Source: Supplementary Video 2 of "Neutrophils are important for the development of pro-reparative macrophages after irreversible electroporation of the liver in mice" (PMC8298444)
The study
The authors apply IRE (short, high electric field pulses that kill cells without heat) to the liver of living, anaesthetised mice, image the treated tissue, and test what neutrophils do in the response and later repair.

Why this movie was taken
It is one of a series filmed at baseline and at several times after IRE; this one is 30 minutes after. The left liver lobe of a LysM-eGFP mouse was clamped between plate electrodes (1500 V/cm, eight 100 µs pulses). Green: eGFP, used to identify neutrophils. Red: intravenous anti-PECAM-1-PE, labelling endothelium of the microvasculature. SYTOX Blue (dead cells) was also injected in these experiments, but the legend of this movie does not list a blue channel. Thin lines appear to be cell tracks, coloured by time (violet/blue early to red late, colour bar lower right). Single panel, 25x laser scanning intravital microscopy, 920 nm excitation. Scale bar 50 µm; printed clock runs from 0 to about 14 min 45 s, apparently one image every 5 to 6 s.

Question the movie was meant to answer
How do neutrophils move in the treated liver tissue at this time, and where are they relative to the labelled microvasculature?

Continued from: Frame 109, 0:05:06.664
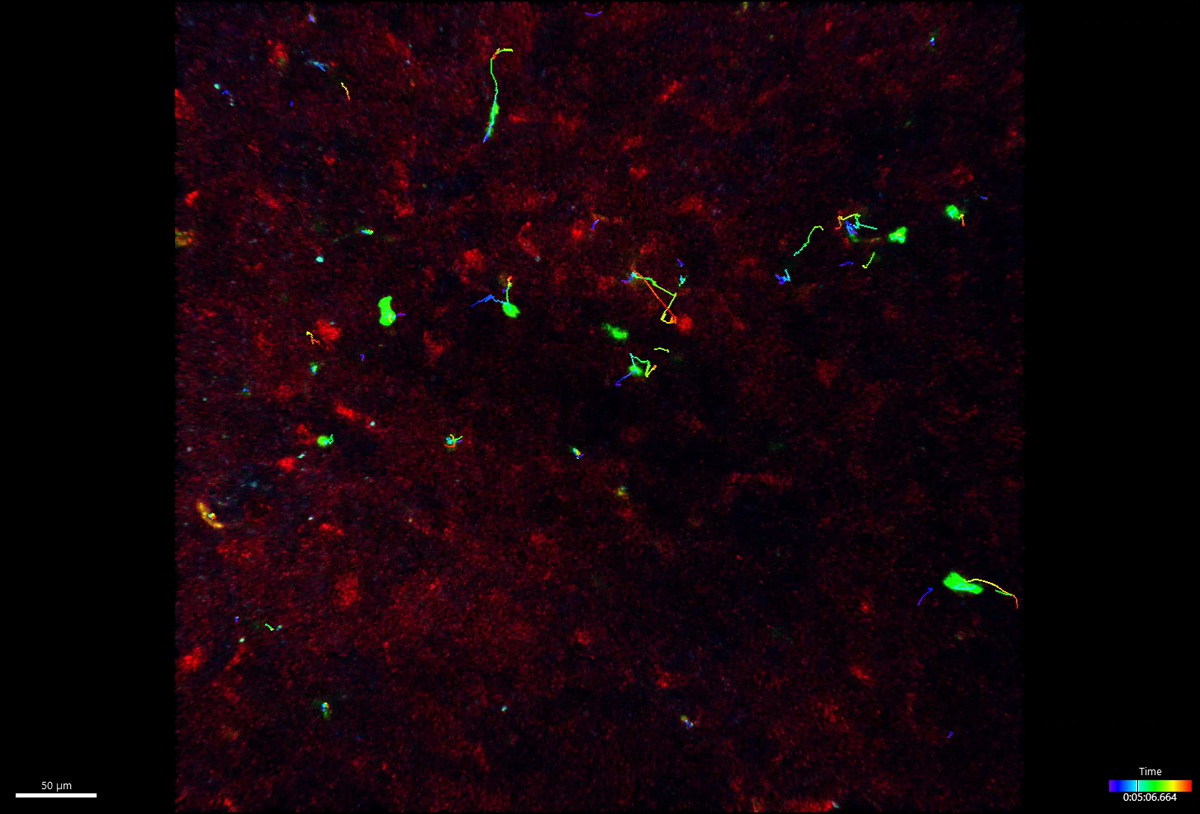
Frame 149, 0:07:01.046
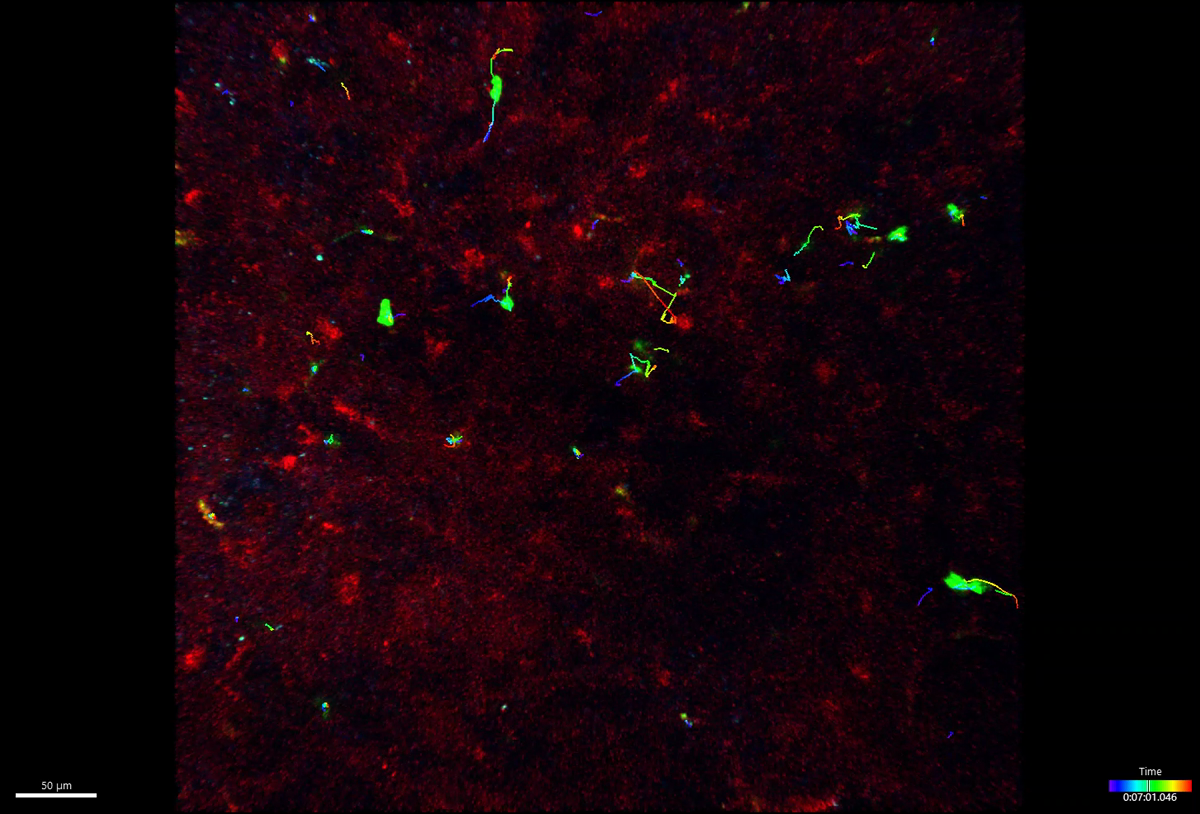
The neutrophil near the top keeps its single front, so its search has become persistent crawling. It advances about 18 µm, nearly all within the first 90 seconds and peaking near 19 µm/min, then pauses. Its body shortens from about 25 to 18 µm as the rear catches up; myosin contraction is probably pulling in the drawn-out tail behind the actin-rich front. It still follows no continuous PECAM-1 outline.

The large cell shows protrusion without travel. It narrows and pushes out a tapered process, reaching about 27 µm in length, then withdraws it while its base stays put. Firm rear adhesion or a blocked path could explain this failed advance. The compact neutrophil beside it loses its steady pace: it pauses, briefly elongates, then turns roughly at right angles to its earlier path and moves about 4-5 µm toward the PECAM-1 patch where another neutrophil had compacted.

The central cell moves roughly 15-18 µm toward its neighbour while fading, probably crawling out of the imaged plane. The lower-right pair stays merged with little net movement and recruits no others, so contact lasting minutes looks likelier than passing overlap, but this is not swarming.

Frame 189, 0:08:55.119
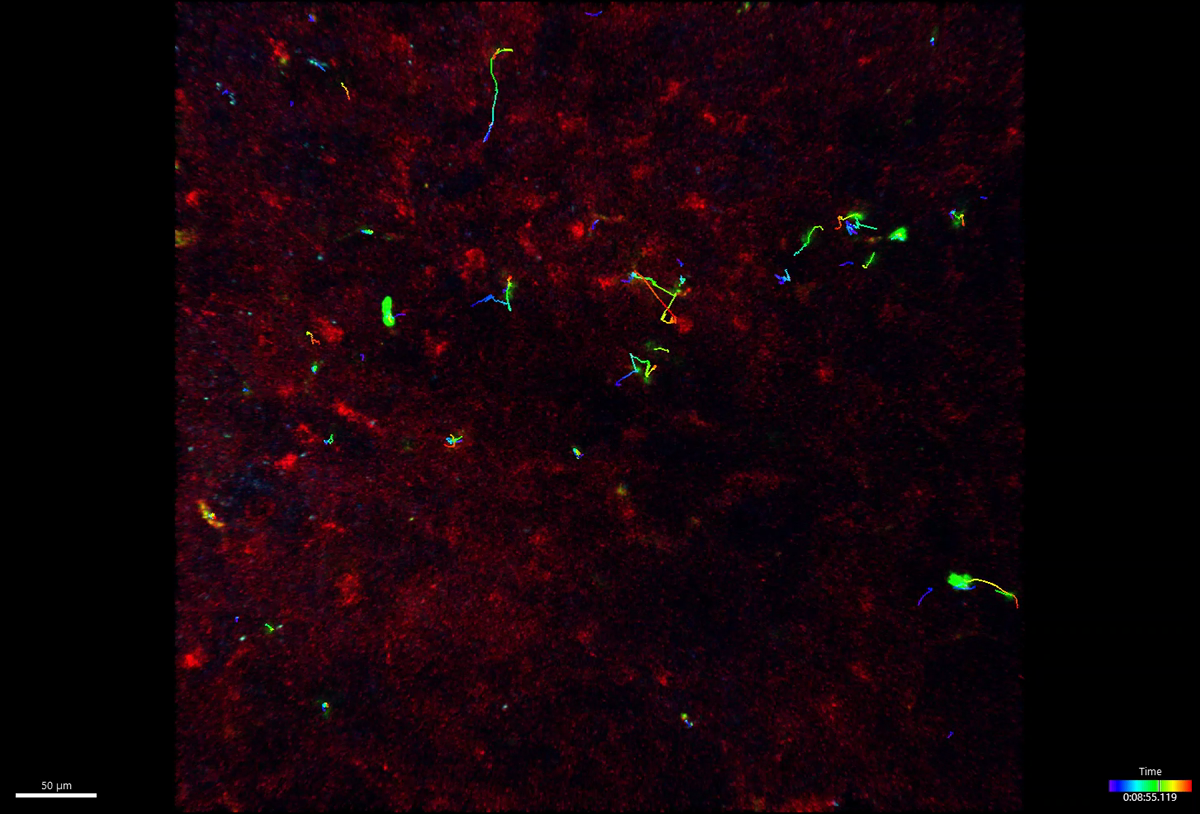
The two lower-right neutrophils part. The outer one draws out along the later track, separates by about 7:42, and crawls some 15 µm in 45 seconds (roughly 19 µm/min). It then stops about 8 µm short of the field edge and fades, probably turning out of the imaged depth. The other stays behind as a compact body about 13 µm long, then broadens to about 17 µm in the last half minute. Their contact was therefore lasting but temporary, ended by one cell polarising and leaving. No new neutrophils join the one left behind.

The neutrophil near the top slows, edges about 7 µm further along its path, then shrinks to a small remnant and is gone by about 8:35. It is probably crawling out of the imaged depth, since its track continues beyond this point. Death or loss of eGFP would also dim it, but the body shrinks smoothly with no burst or debris.

The compact neutrophil keeps to its new heading and moves roughly 7 µm toward the PECAM-1 patch while thinning and dimming. Several other faint cells dim too, so a slight depth shift may contribute. However, the large cell stays bright while it changes from a tapered to a rod-like, two-lobed body, still almost in place, probably with a firmly adherent base.

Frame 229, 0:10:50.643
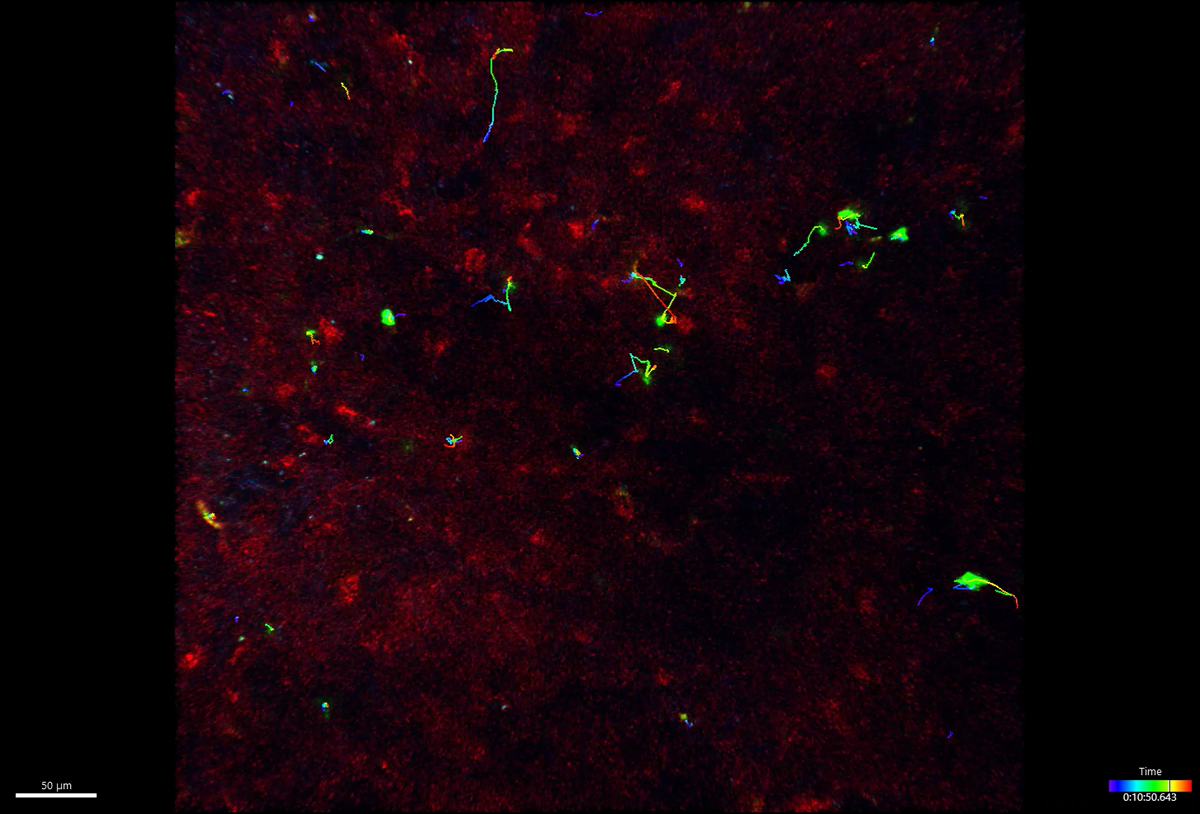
The neutrophils shift activity between cells, while the tissue as a whole forms no focus. The large cell draws in its upper end over the first minute, then stays rounded, shortening from about 22 to 12 µm. Its base hardly moves, so this is another failed advance: myosin probably contracts the front back toward an adherent rear.

The neutrophil left at lower right broadens slowly to about 20 µm without travelling while its former partner's last faint signal disappears at the field edge. In the last 30 seconds it draws out a tapered end along its later track and shifts about 5 µm. It has probably polarised and begun to leave by nearly the route its partner took.

Bright neutrophils also emerge late near the centre, beside a PECAM-1 patch, and in the upper-right group. Entry from another depth is likelier than a burst of recruitment: faint signal was already present at some of these sites, and one upper-right cell crawled about 10 µm along its track while still dim. The cell near the top does not return, consistent with it having left the imaged depth.

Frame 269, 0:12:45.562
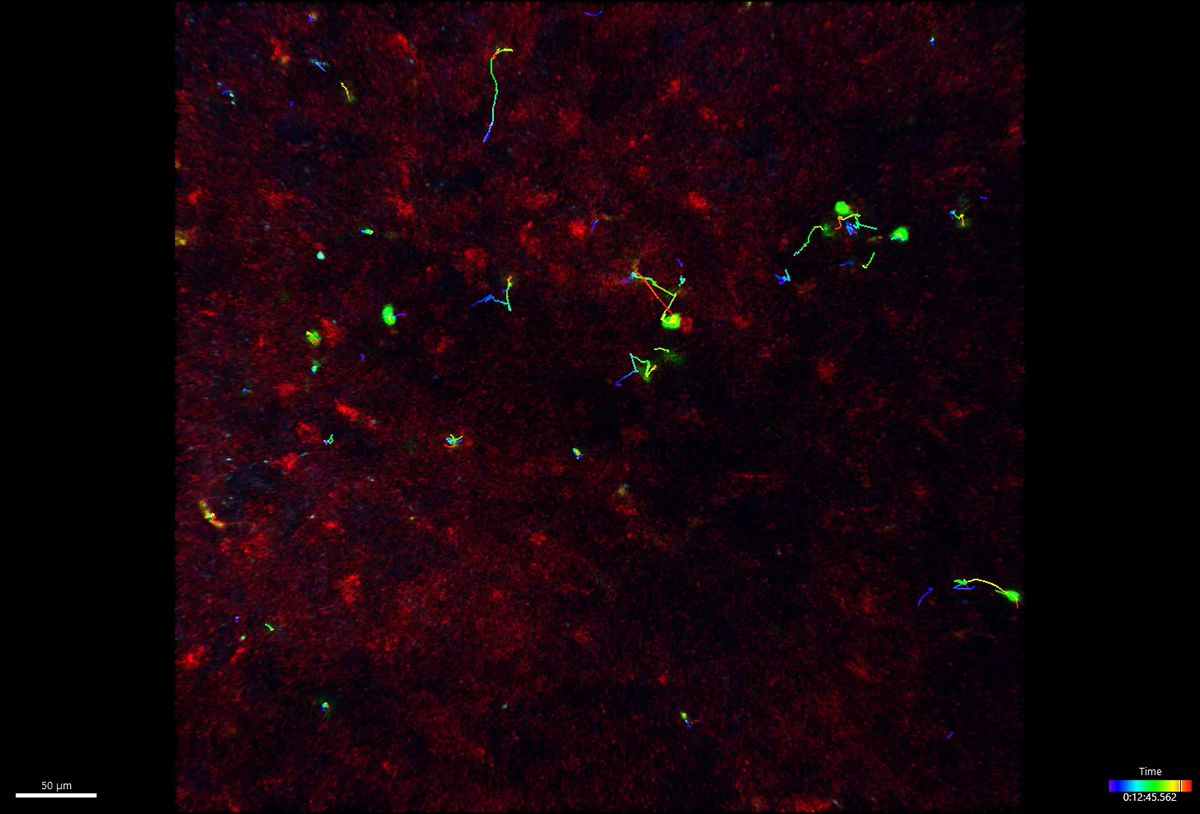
The lower-right neutrophil turns its new polarity into sustained crawling. The body narrows into a streamlined shape and travels about 26 µm, at roughly 17 µm/min for the first minute, then slows to about 7 µm/min and shortens as it nears the field edge. A stable actin-rich front with myosin pulling in the rear would do this. It takes nearly the same line as its partner did three minutes earlier, and slows near the place where that cell faded. A shared channel such as a sinusoid would explain both runs, as would a common attractant or a trail left by the first cell, but no continuous PECAM-1 outline marks the route.

The neutrophil beside the central PECAM-1 patch grows and brightens gradually into a round body about 12 µm wide, edging about 6 µm toward the patch. This fits a cell rising into view and perhaps adhering to endothelium, though contact in depth is unproven. In the upper-right group, one neutrophil rounds up and shifts about 5 µm while its neighbour fades. The large cell briefly becomes lobed, then oval, still almost in place. Persistent migration thus remains limited to single cells, with no sign of a shared target for the whole field.

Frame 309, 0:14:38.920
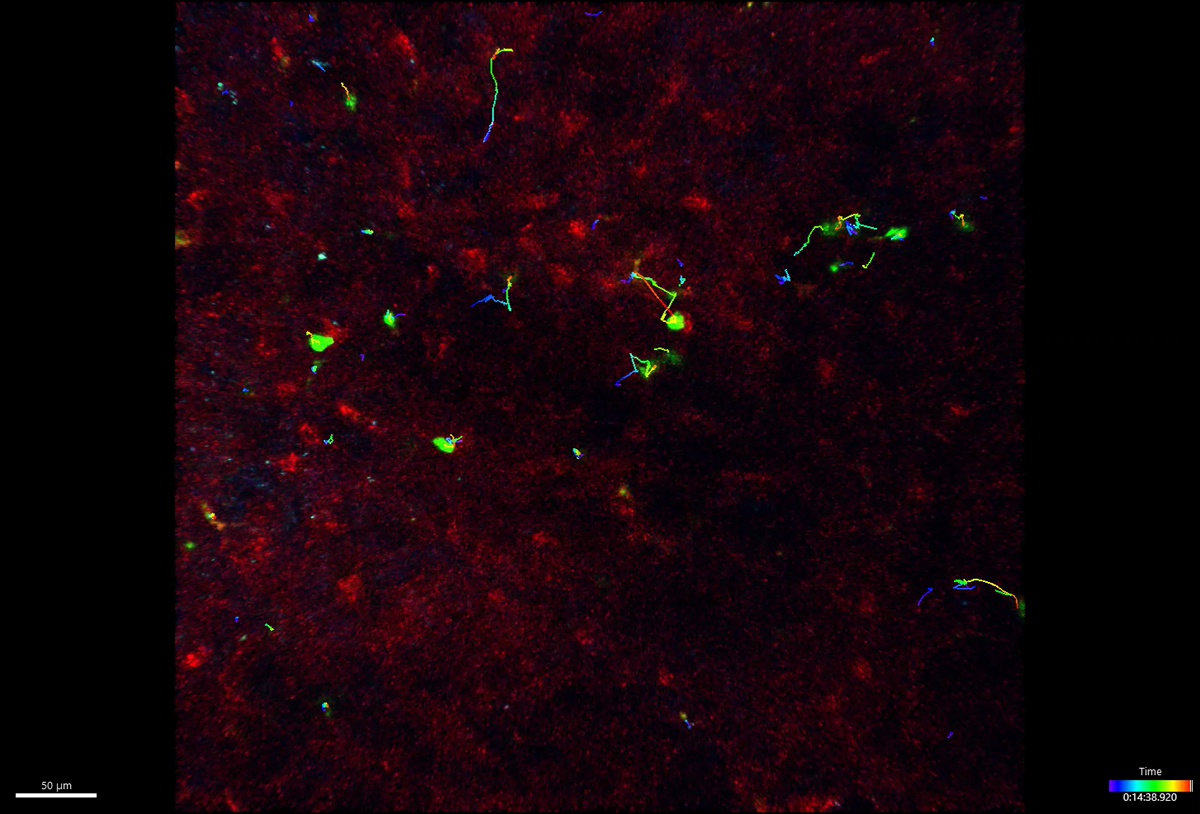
Neutrophil activity shifts again from cell to cell, still without a shared target. Two neutrophils, one to the left of the large cell and one below it, brighten and broaden over almost two minutes, reaching roughly 15 µm across. The lower one first fills out, then flattens and extends a blunt process, its centre shifting about 6 µm; the other spreads and moves about 5 µm toward a PECAM-1 patch. Both had earlier local tracks, and the left one was already visible, so they are probably rising into the imaged depth and polarising, rather than newly arriving from blood.

The large cell shrinks and dims in place, so its repeated failed advances end without travel. The central neutrophil stays against its PECAM-1 patch, which strengthens the case for adhesion. In the upper-right group, the rounded cell fades while its neighbour elongates. The lower-right crawler slips across the field edge until only a dim remnant is left inside it.

Over nearly 15 minutes, most neutrophils search locally and few migrate persistently. Some linger by labelled endothelium, but the patchy PECAM-1 cannot show whether they are inside vessels.

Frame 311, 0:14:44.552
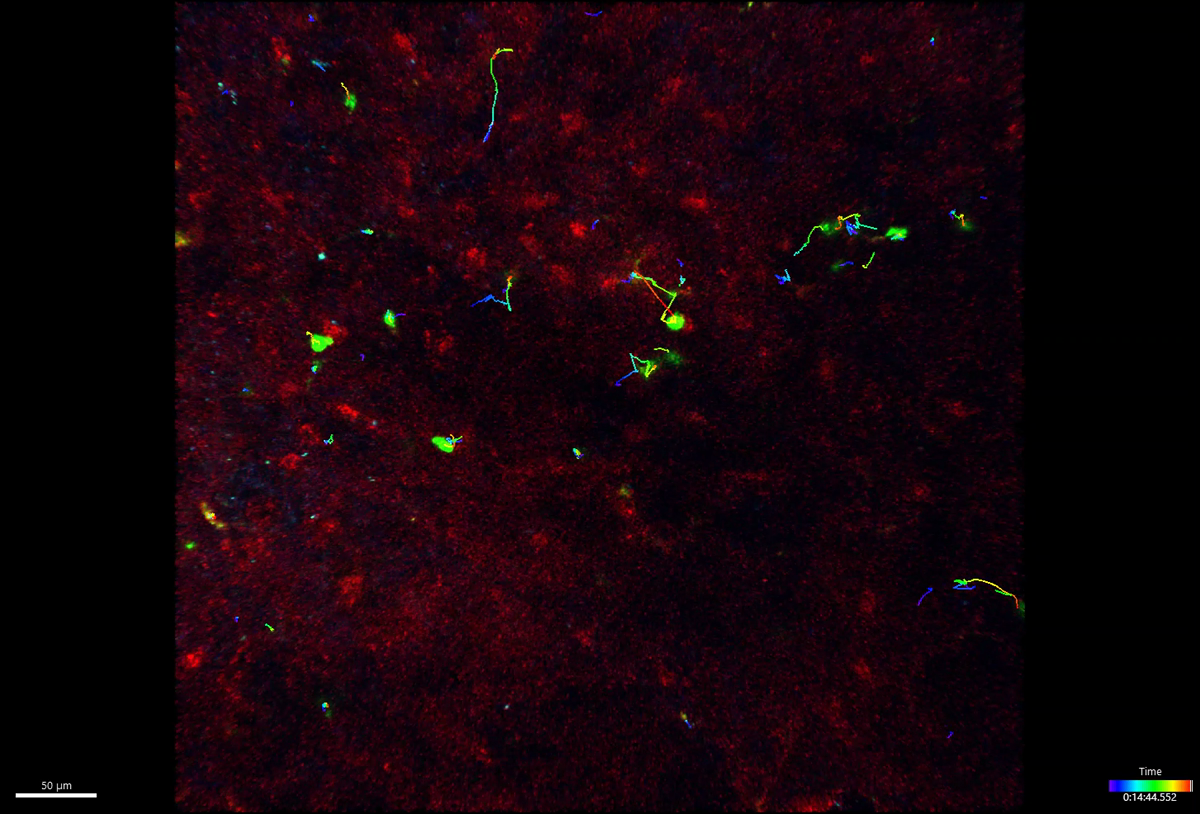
The neutrophils do not visibly change course in these last 5-6 seconds. Even at the 6-19 µm/min measured earlier, a crawling cell would advance only about 0.5-2 µm, so this stillness does not mean that migration has stopped. The neutrophil beside the left-hand PECAM-1 patch becomes slightly more notched, and a small cell in the upper-right group dims. Cortical actin remodelling and a slight depth shift could explain these, but a single image step cannot separate either from flicker. The central neutrophil keeps its place against its PECAM-1 patch, and the dim remnant of the lower-right crawler is still at the field edge.

The movie thus ends with scattered, individually behaving neutrophils and no swarm. Without a continuous vessel outline or the same field filmed before treatment, it cannot show whether IRE caused this pattern or whether the cells are still inside sinusoids.

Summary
In liver, neutrophils arrive through sinusoids and crawl by pushing an actin-rich front while myosin pulls in the rear. Thirty minutes after IRE, about twenty scattered eGFP-positive cells, probably mostly neutrophils, move independently. The neutrophil near the top stretches, advances, reverses and turns again during 0:00-3:12. It then commits to one direction, covering about 15 µm by 5:06 and another 18 µm by 7:01, before disappearing by about 8:35, probably by leaving the imaged depth. The large cell creeps about 9 µm in the first 90 seconds, then only extends and withdraws processes around a fixed base, probably held by adhesion or blocked. At lower right, one neutrophil reaches another at about 3:12 and their outlines stay merged for over four minutes. The outer cell then crawls away at roughly 19 µm/min (about 7:40-8:30), and the second follows nearly the same route after 10:50, covering about 26 µm and slowing toward the field edge. Other cells appear or brighten late, including two beside PECAM-1 patches, probably rising into view. No swarm forms.

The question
The movie answers the movement part fairly well and the vessel part only partly. Most neutrophils move locally, with pauses, turns and shape changes. A few crawl persistently, at roughly 6-19 µm/min, without a target shared across the field (top cell, 3:12-7:01; compact cell, 3:12-5:06; lower-right cells, 7:40-8:30 and 10:50-12:45). Some lie beside PECAM-1 patches, including the central and left-hand cells at 14:44, and the compact cell turns toward one (7:01-8:55); many do not. The persistent crawlers follow no visible vessel outline. Patchy PECAM-1 and projection leave inside versus outside vessels unresolved. Long straight segments in the central track may join different cells, so track lengths need caution. The series' baseline movie shows similarly isolated PECAM-1 patches and a similar median neutrophil speed (3-4 µm/min in both), although its more mobile cells travel further in 2.5 minutes (upper quartile about 13 against 8 µm). These are single fields with incomplete tracking, so a shift toward local searching after IRE is only a suggestion.

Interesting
Two lower-right neutrophils leave one after the other by nearly the same path, about three minutes apart. A shared channel is the simplest explanation; a common attractant or a trail left by the first cell is possible. The order and route are clear; the cause is not. A plasma dextran and a second endothelial marker would show whether the path is a sinusoid.

The top neutrophil changes direction repeatedly before a nearly straight run. Competing fronts may resolve into one, or it may enter a channel that PECAM-1 does not reveal. The reversals are clear; the cause is uncertain. An actin or myosin reporter would help.

The large cell reshapes for almost the whole movie with little travel after the first 90 seconds. Strong adhesion, a physical block or injury by the pulses could explain this. I am confident of the behaviour, not the cause. Acute integrin blockade and calcium imaging with a membrane-damage dye would help.

Bright neutrophils fall from about twenty to about ten, and PECAM-1 signal weakens, mostly in the first three and a half minutes. The labelled pattern changes as well as dims, so a shift of the imaged plane is the likeliest main cause, with bleaching possibly added. Perfusion loss is a weaker explanation, because the companion Evans Blue movie is described as showing perfused vessels at this time. Deeper z-stacks, a stable tissue reference and sham-treated controls would test this.

